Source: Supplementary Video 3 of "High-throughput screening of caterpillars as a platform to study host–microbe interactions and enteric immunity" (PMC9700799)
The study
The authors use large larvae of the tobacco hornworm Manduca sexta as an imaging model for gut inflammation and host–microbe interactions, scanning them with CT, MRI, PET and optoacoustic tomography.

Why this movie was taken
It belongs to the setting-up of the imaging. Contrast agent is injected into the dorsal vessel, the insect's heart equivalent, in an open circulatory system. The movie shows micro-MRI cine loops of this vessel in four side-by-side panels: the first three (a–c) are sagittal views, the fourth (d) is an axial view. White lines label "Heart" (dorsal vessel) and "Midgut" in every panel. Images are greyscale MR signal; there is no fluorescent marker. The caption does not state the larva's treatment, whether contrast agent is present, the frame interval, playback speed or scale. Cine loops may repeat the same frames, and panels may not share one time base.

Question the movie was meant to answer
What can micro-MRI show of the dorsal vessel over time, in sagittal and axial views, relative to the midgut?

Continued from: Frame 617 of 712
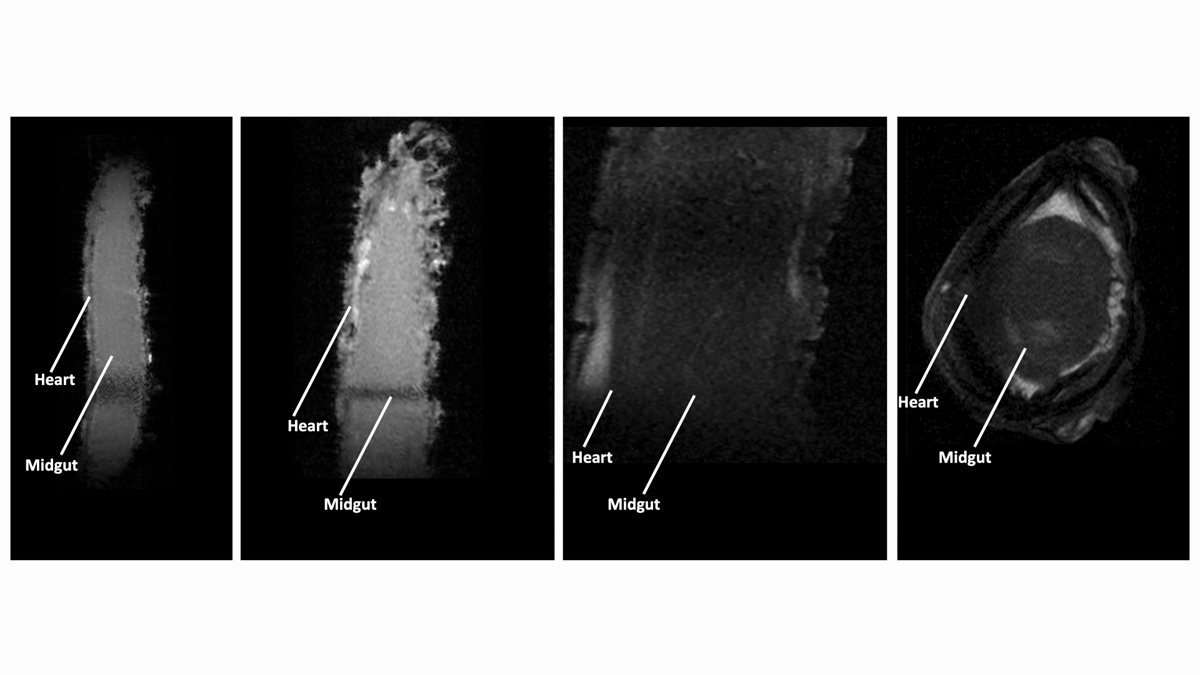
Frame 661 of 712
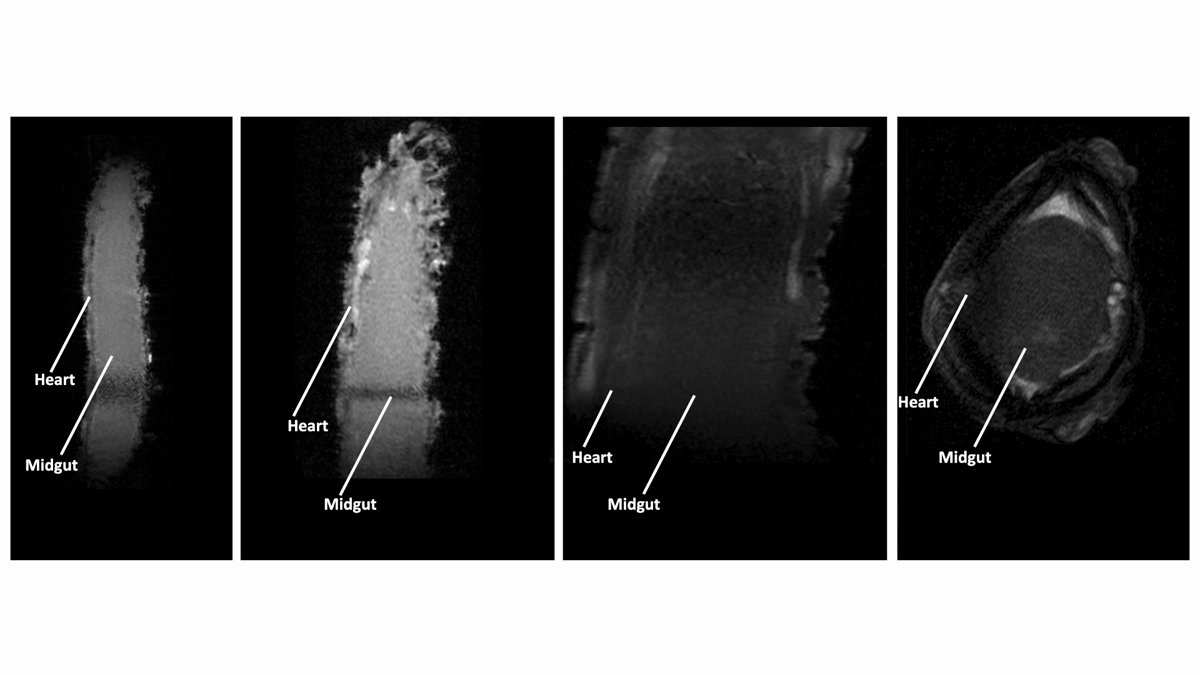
The heart drives its bolus forward, and this pass of the loop shows the order well. In the close sagittal view, the lower, probably posterior stretch widens first, and the filled column then lengthens step by step toward the probable head end. The lowest stretch starts to narrow just after the forward stretch has filled, the middle follows, and the forward stretch keeps its width longest. Regions that fill earlier thus narrow earlier, as expected of a traveling contraction pushing hemolymph ahead of it. The wider sagittal view agrees: its bright column moves past the heart label as the lower end fades, then breaks into patches.

The bright column then collapses quickly, leaving faint curved lines along its former course, perhaps the narrowed vessel wall and adjoining tissue. The strand beside its forward end is already visible near peak filling, so emptying alone did not create it. The lower ventral streak stays steady through the cycle, but the forward ventral patch dims during filling and recovers as the column narrows and collapses. That timing fits hemolymph delivered to the forward body cavity, without proving it.

The cross-sectional heart fills to an oval and returns to near-dark, the empty phase of its repeated cycle.

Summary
The dorsal vessel fills with hemolymph from its lower, probably posterior end forward, then narrows in the same order, apparently driving fluid toward the head. In the close sagittal view it is dim at frame 1, the lower stretch lights by frame 29, and the filled column reaches the forward end by about frame 45. The lowest stretch starts to thin at frame 49, the lower and middle stretches have thinned by frame 53 while the forward stretch stays bright, and all has collapsed by about frame 63. The wider sagittal view shows a bright column passing the heart label and fading behind. The narrow first view shows a fainter streak with the same lower-to-upper order.

Each panel repeats one short cycle: about 68 frames in the close view, 41–42 in the axial view and 44–46 in the wider view. Even the noise grain recurs, so these are replays and not successive beats. The close view also skips about 30 frames of its loop at frame 357, which makes a false early beat, and all panels stop at about frame 661. The midgut and body wall keep their shape. Constancy over 712 frames says nothing about rhythm or about retained agent.

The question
The movie answers it partly. Micro-MRI clearly separates the moving vessel from the nearly still midgut. Sagittal views show its length, its fold-following curve and the order of filling and emptying (frames 29–63 and 617–661). The axial view shows its position between gut and dorsal wall, and its change from near-dark (frame 1) to a full oval (frames 21–27).

Signal mixes vessel volume with hemolymph flow, and in *Manduca* pupae flowing hemolymph itself appears bright in one sequence [PMC3061581], so the oval's area is not a secure measure of stroke volume. In the axial view, signal in the other tissues also falls as the heart brightens, so brightness cannot be compared across its images. Without time or scale, heart rate and wave speed cannot be obtained. Agent delivery cannot be judged either. In the paper's Supplementary Video 4, the dorsal side stays about three times brighter 2 and 4 minutes after injection than before it; here no lasting bright layer lines the gut.

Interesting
First, filling travels forward as well as emptying: the bright front takes about 16 of the 68 frames to cross the close view. This fits a bolus arriving from behind better than equal inflow through all ostia at once. Mosquito larvae take hemolymph in only at the tail end [PMC5027632]; whether *Manduca* larvae do is open. I am confident of the order, less of its cause, because inflow also raises signal. Tracer particles or phase-contrast MRI, with optical recording of wall motion, would separate flow from contraction.

Second, the vessel loses about half its width at mid-length, and nearly all of that comes from the gut-facing wall (frames 49–53). Suspension may anchor the dorsal side, so that contraction loads the alary muscles and stores elastic recoil for refilling. I am confident of the motion; the mechanism is a guess. Cutting alary muscles and measuring refilling would test it.

Third, a patch near the forward ventral body wall and a strip beside the vessel's forward end dim during filling and recover as the column narrows and collapses. In the axial view the rim on the gut's far side brightens more than the gut as the heart empties. Both could be hemolymph returning through the body cavity, but flow-sensitive signal is as likely. Velocity-encoded imaging of these spaces would decide.

